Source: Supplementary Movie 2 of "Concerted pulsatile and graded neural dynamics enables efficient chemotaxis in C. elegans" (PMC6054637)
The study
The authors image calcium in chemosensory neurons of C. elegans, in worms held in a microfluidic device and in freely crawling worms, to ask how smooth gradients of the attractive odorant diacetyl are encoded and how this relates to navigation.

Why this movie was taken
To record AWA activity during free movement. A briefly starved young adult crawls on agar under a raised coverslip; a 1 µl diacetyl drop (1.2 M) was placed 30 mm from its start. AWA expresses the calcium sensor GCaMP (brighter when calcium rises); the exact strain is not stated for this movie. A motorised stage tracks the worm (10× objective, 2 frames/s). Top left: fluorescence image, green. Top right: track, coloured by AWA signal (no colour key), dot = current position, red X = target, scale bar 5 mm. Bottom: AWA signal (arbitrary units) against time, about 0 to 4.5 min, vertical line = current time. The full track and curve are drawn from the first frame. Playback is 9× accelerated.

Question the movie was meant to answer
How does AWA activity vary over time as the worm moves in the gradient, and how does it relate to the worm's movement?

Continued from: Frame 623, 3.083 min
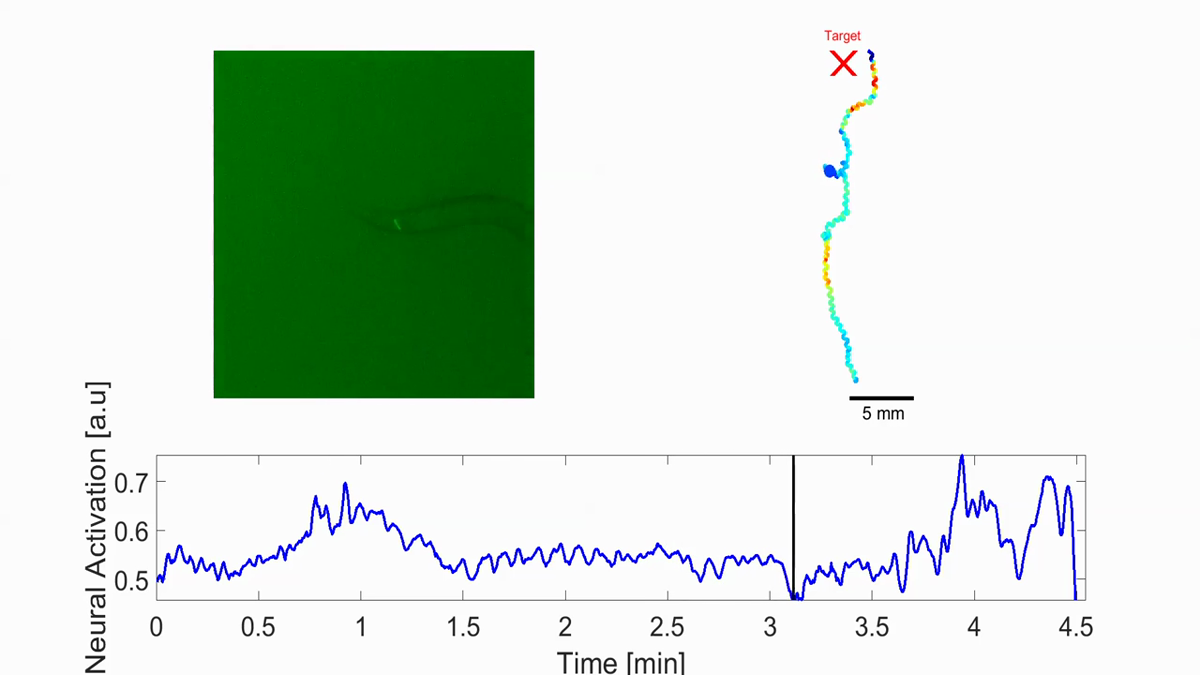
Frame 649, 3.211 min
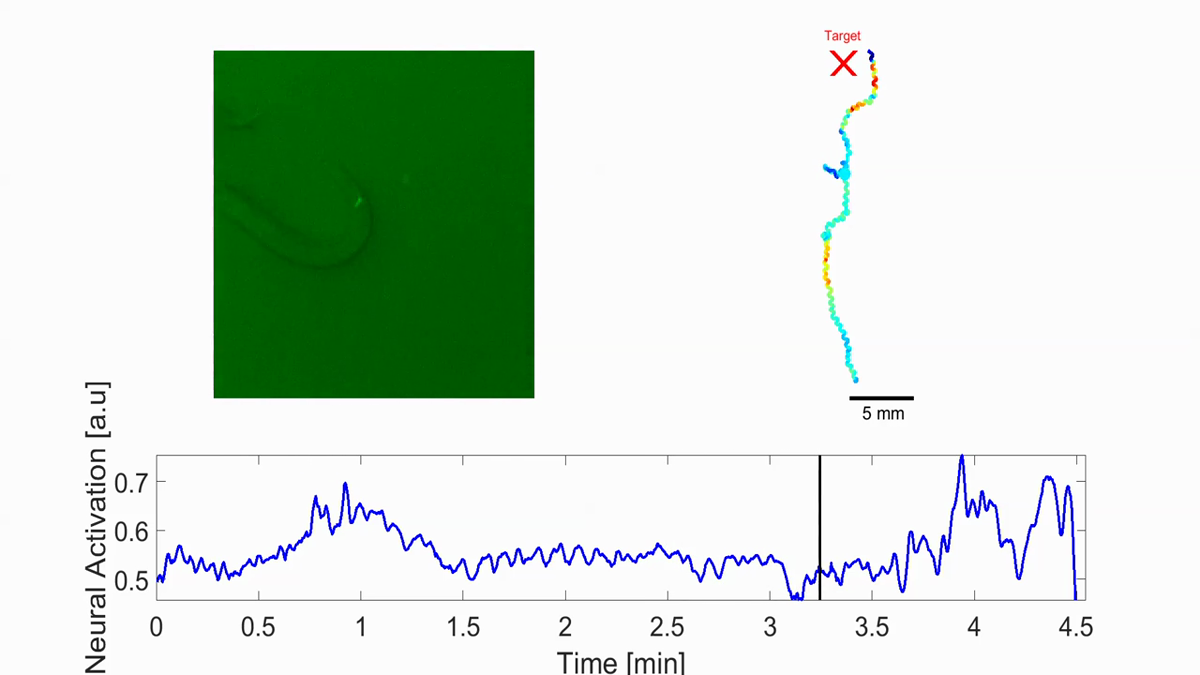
The worm ends its reversal with a turn that roughly reverses its heading while AWA calcium partly recovers. It backs for another 2 s, fast, about 1.1 mm in the whole reversal, as its body folds into a U. Within about 3 s the nose then swings from facing outward, through the side away from the target, to facing inward, with the body following in a loop tight enough for the head to meet the body. Coming straight after the reversal, this is a clear omega turn, and the pair makes a pirouette. The worm returns about 1 mm sideways, much of it while still backing and only about 0.3-0.4 mm by crawling after the turn. It makes little net gain toward the target and ends with its nose bending targetward.

AWA stays near 0.46 through the backing, then rises to about 0.50-0.52 as the nose comes around, still below its previous 0.54. Low AWA thus spans the retreat and ends with the turn. That fits odour falling while the worm backs away and steadying once it stops. It also fits disinhibition of turning circuits such as AIB, with SMD and RIV neurons probably driving the deep bend, though posture and focus also changed.

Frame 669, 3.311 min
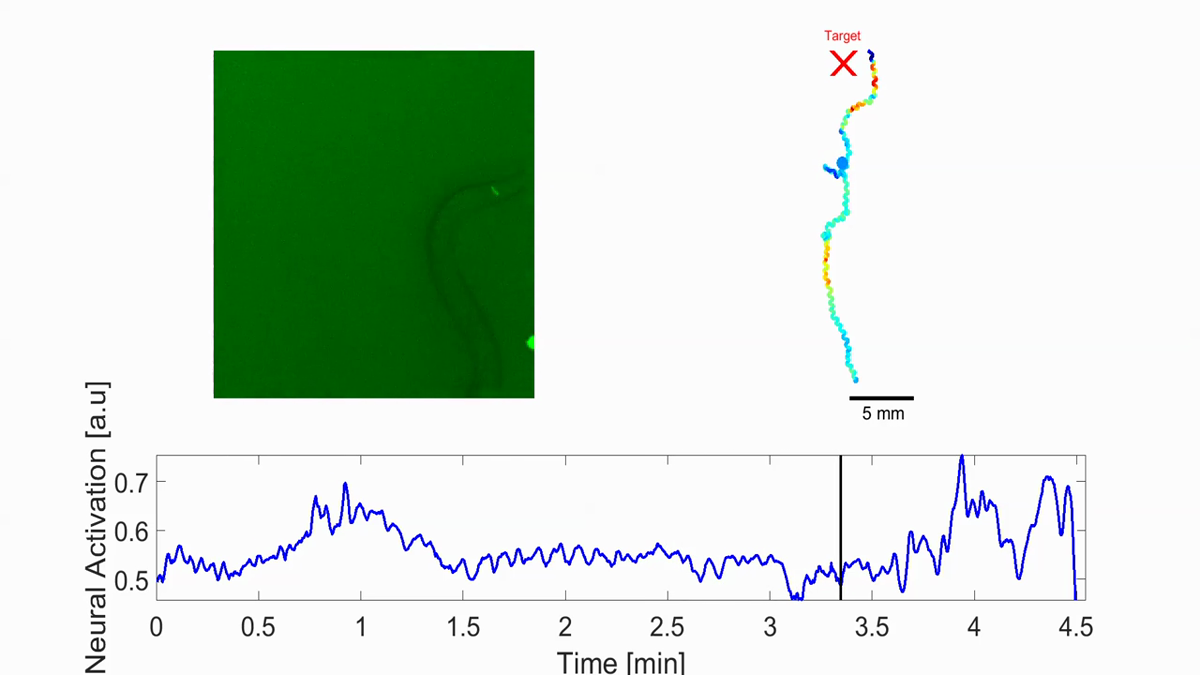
The worm turns the end of its pirouette into a forward run toward the target while AWA calcium stays low. The nose swings outward across the target direction, then to the other side and back, with the body following each bend. A full head cycle takes about 4 s, against 6-7 s during the earlier slow stretch, so locomotor drive has picked up. In about 6 s the worm gains about 0.8 mm toward the target, without reversal or deep fold.

AWA rises briefly to about 0.53, then slips to about 0.49, below its usual 0.54. The brief rise coincides with the head passing a bright particle on the agar, which may contaminate it. The worm therefore resumes approach without a clear AWA increase, as it did after the earlier stall. Renewed odour rise is probably still too recent or shallow to engage voltage-gated calcium entry. The forward circuit (AVB and head motor neurons) could restart by default after the turn, or respond to small AWA changes or other sensory neurons. One favourable exit cannot show that AWA chose the direction.

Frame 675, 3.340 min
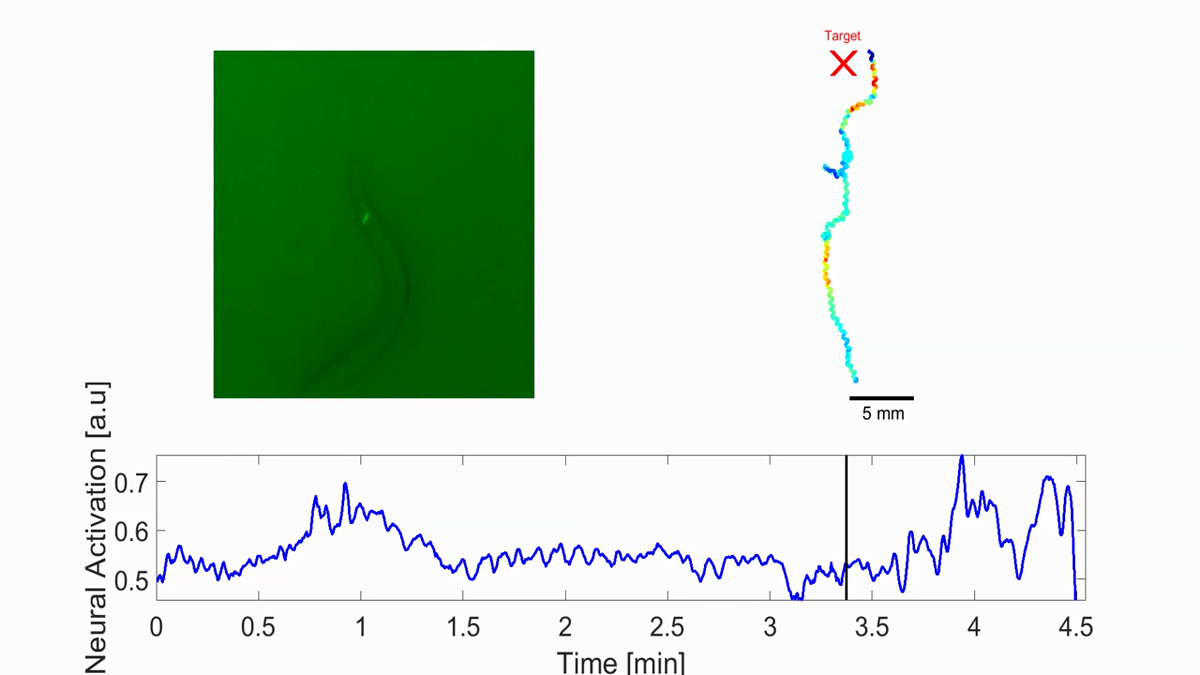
The worm swings its nose from sideways to roughly toward the target while AWA calcium climbs back to about 0.53, close to the level before the pirouette. The swing takes under 2 s, matching the 4 s head cycle, and the body follows the bend as the worm advances, with no reversal or fold. The dot moves about half a millimetre, mostly targetward.

AWA rises from about 0.49 as the nose comes around. A plausible reading is that the nose reaches more concentrated odour both by swinging and by advancing, giving AWA a small receptor current. But 0.04 units is no more than its usual ripple, and the soma region also rotates with the head, so tilt or focus could contribute. The bright particle is well clear of the head, so the particle contamination suspected for the earlier brief rise does not explain this one. The targetward course was already established, so this rise did not start it, though it could help sustain the run.

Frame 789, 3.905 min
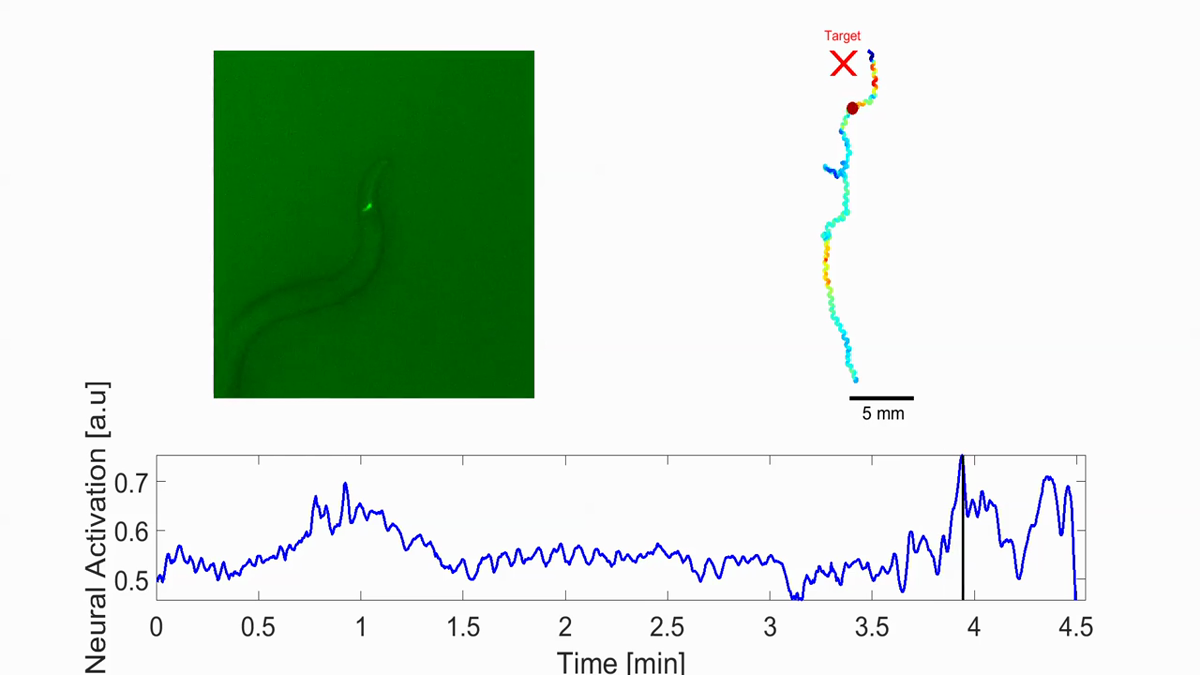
AWA enters its second strong calcium episode and peaks at about 0.75, the highest value so far, while the worm keeps running toward the target. The reporter ripples between about 0.50 and 0.55, dips to 0.48 near 3.65 min on the trace clock, jumps to about 0.60, sags to 0.51 near 3.82, then rises by about 0.24 within 7 s. The soma region brightens with it.

The worm gains nearly 4 mm at about 0.11 mm/s, slower than in the first episode and without speeding up as calcium rises. Speed alone therefore cannot explain the larger peak. About 3.5 mm from the source the gradient is probably steeper, so each step brings a larger odour rise, and voltage-gated channels may sharpen it into pulses. The deep troughs between pulses suggest rapid adaptation or head sampling, though tilt and focus may add to them.

The 3.65 min dip, deeper than the one before the hook near 2.7 min, is followed by continued approach with no resolved reversal, so a brief AWA fall does not reliably trigger turning.

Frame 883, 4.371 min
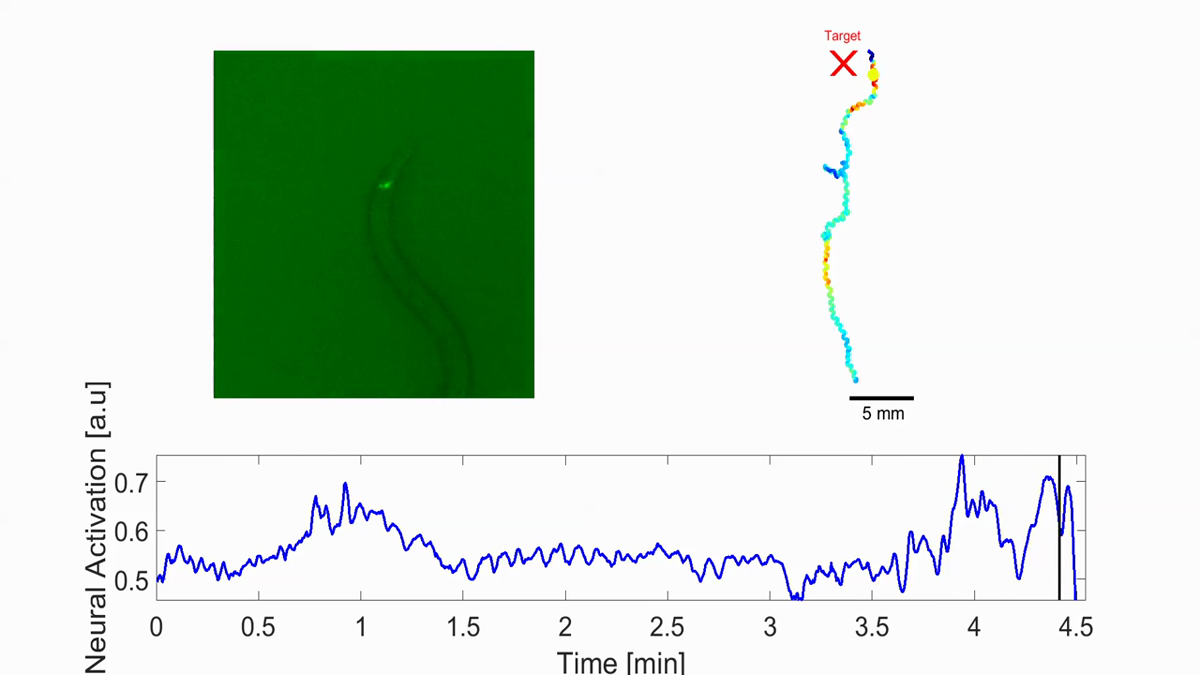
AWA calcium sags and then surges again as the worm steers back in, but it follows the worm's approach only in part. After the 0.75 peak the worm veers sideways, staying about 3.4-3.5 mm away. AWA nevertheless holds near 0.65 for about 8 s without any net approach, before falling through 0.58 to 0.50 near 4.22 min on the trace clock. Calcium therefore does not simply report closing distance; slow decay, intrinsic pulsing or odour sampled by the wide head swings could sustain it. The worm then steers through about a right angle, with no visible reversal, and speeds up to about 0.15 mm/s. As the distance shrinks to about 2.5 mm, AWA climbs to 0.71. The turn starts before this rise, so the rise did not trigger it.

Now AWA has dropped to about 0.6. The worm is drawing level with the target, off to one side, so it closes the distance more slowly. Probably receptor current tracks the odour's rate of rise and adaptation quickly ends each response, shaping these pulses. Tilt may contribute. What looks like a second worm also lies against the head beside the soma just at the trough, before the rise, so touch or stray signal is another possible influence.

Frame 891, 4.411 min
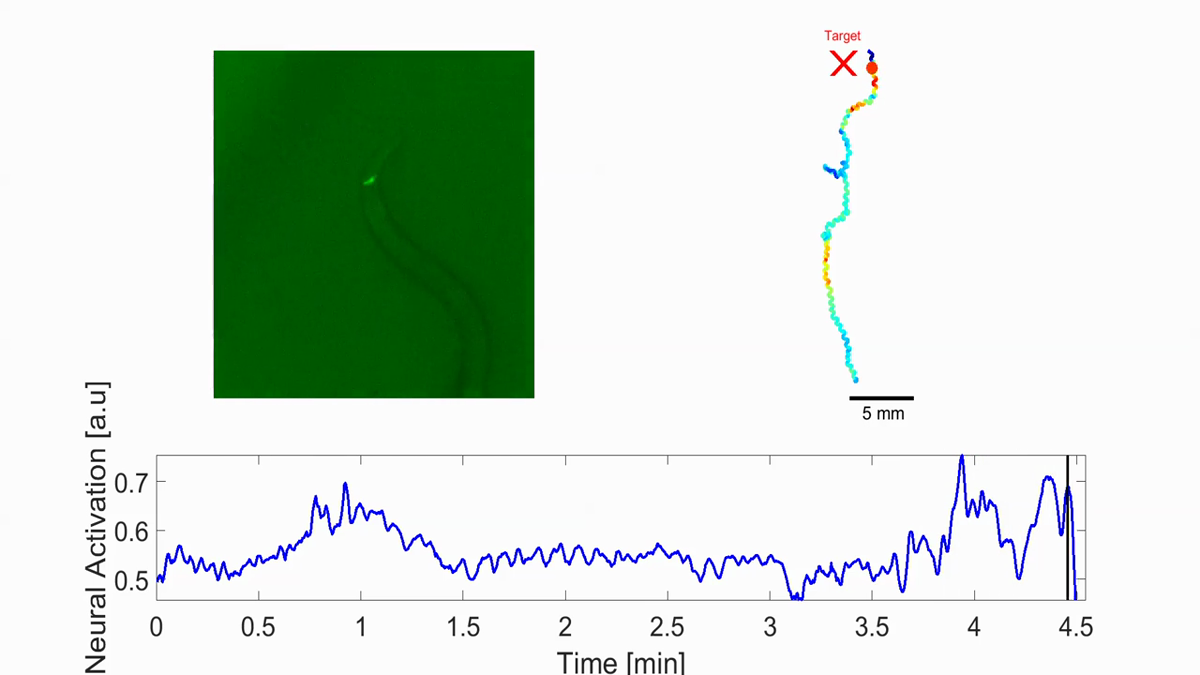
AWA fires another calcium pulse as the worm makes one full head swing while crawling on. The reporter bottoms near 0.59, then climbs to about 0.69 in roughly 2 s. During this rise the nose sweeps from facing outward across to the target side, then back outward. The worm moves about 0.5-0.6 mm, nearly 0.25 mm/s, without reversal or deep fold, and its distance from the target shrinks by about 0.3 mm.

Close to the source, a swing toward the drop plus faster advance probably raises odour at the nose enough to restore receptor current and recruit voltage-gated calcium entry. This weakens the last note's explanation that AWA fell because the worm was drawing level: the worm is now even more nearly alongside the target, yet AWA rebounds. The outward phase of the swing fits that dip better. However, AWA is still high when the nose faces outward again, perhaps because calcium and GCaMP lag the odour. One cycle cannot separate sampling from intrinsic pulsing, or from tilt of the rotating soma.

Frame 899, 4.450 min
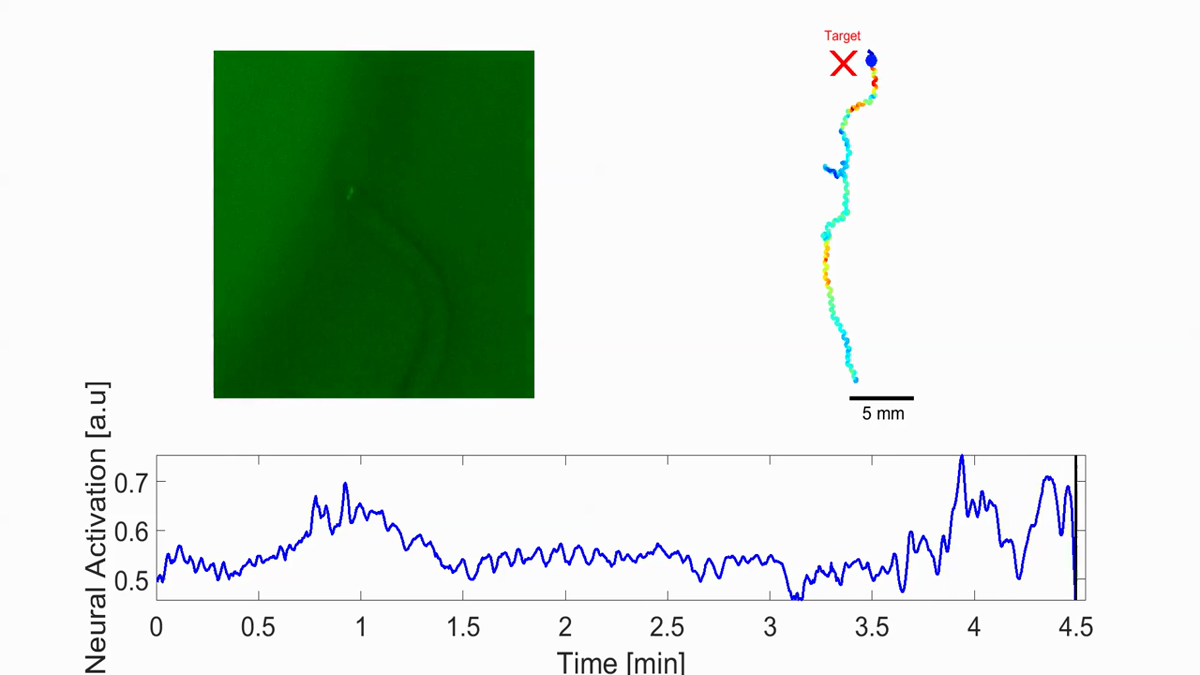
AWA's reporter collapses from near its peak to about 0.46, matching its lowest level so far, as the worm crawls past the target about 2.2 mm to its side. The worm covers roughly 0.6-0.7 mm in just over 2 s without reversal or deep fold, but barely changes its distance, so odour at the nose may have stopped rising and adaptation could be closing receptor and voltage-gated calcium currents.

However, AWA falls while the nose sweeps from outward to targetward, the phase that the last note linked to a rise; this weakens the head-sampling explanation, unless calcium lags the odour. Most of the drop takes about a second and the soma region dims with it, just as the head meets a diffuse bright background edge, so background or focus probably exaggerates it.

Over the recording, AWA pulses during some approaches but not others, fitting an adaptive response to odour change better than a simple concentration readout, although AWA's causal role in steering remains unproven.

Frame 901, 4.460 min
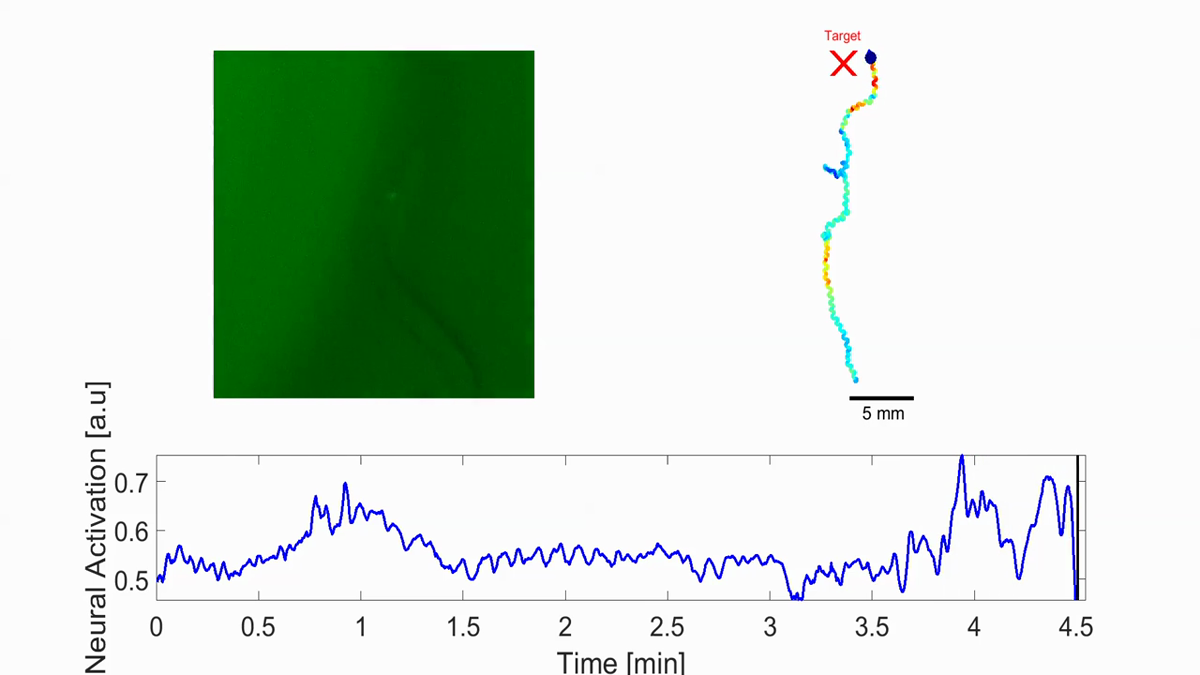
AWA's plotted curve ends at the bottom of the trace just before this moment, and nothing here shows whether calcium is really that low. Over less than a second the soma spot fades to a faint point, while the outline of the head also blurs into the bright background edge. A neuron's calcium drop would not blur the head, so defocus or background probably accounts for much of the loss. The trace meets the lower limit of the plot here, as it did near 3.1 min, so the earlier value of 0.46 is only an upper bound in both cases.

The worm moves on a few tenths of a millimetre and has just passed level with the target, still about 2.2 mm to its side. Its head bends from targetward back toward its direction of travel, without a visible reversal. Odour input probably has stopped rising, which would let adapted AWA fall silent, but this ending does not test that.

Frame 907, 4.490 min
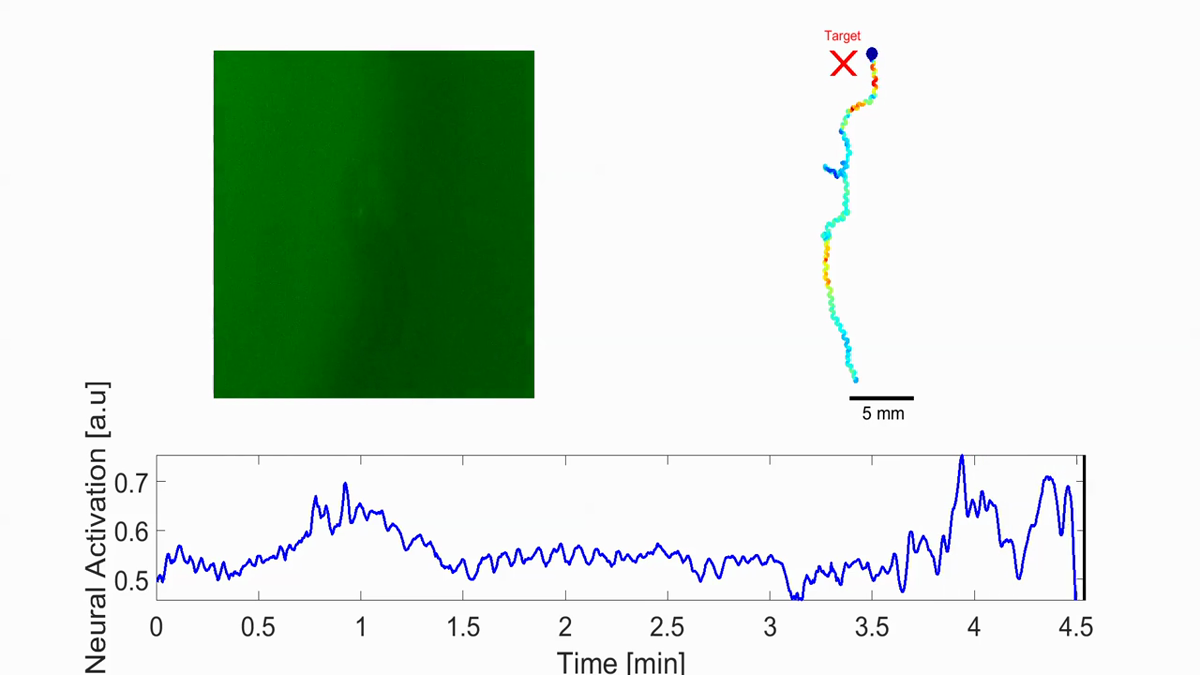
The worm crawls on past the target, and AWA's reporter is still detectable, so the apparent collapse cannot be read as the neuron falling silent. The soma spot, nearly lost a moment ago, brightens again for about half a second, then fades within a second as the head outline blurs against the bright background. GCaMP usually decays more slowly, so these changes more likely reflect focus or tilt than a new calcium pulse.

The time cursor has moved beyond the visible curve, but the track still codes AWA's signal, and it stays at the lowest end of its scale even while the soma is visible again. The measured value is therefore low, though blur and the uneven background could account for that.

The worm advances roughly 0.3 mm without a visible reversal while its nose swings targetward and then apparently back. Its distance from the target grows slightly, from 2.2 to about 2.4 mm. Odour at the nose has probably levelled off or begun to fall, which should reduce AWA's drive. The recording ends too soon to show whether this triggers a turn.

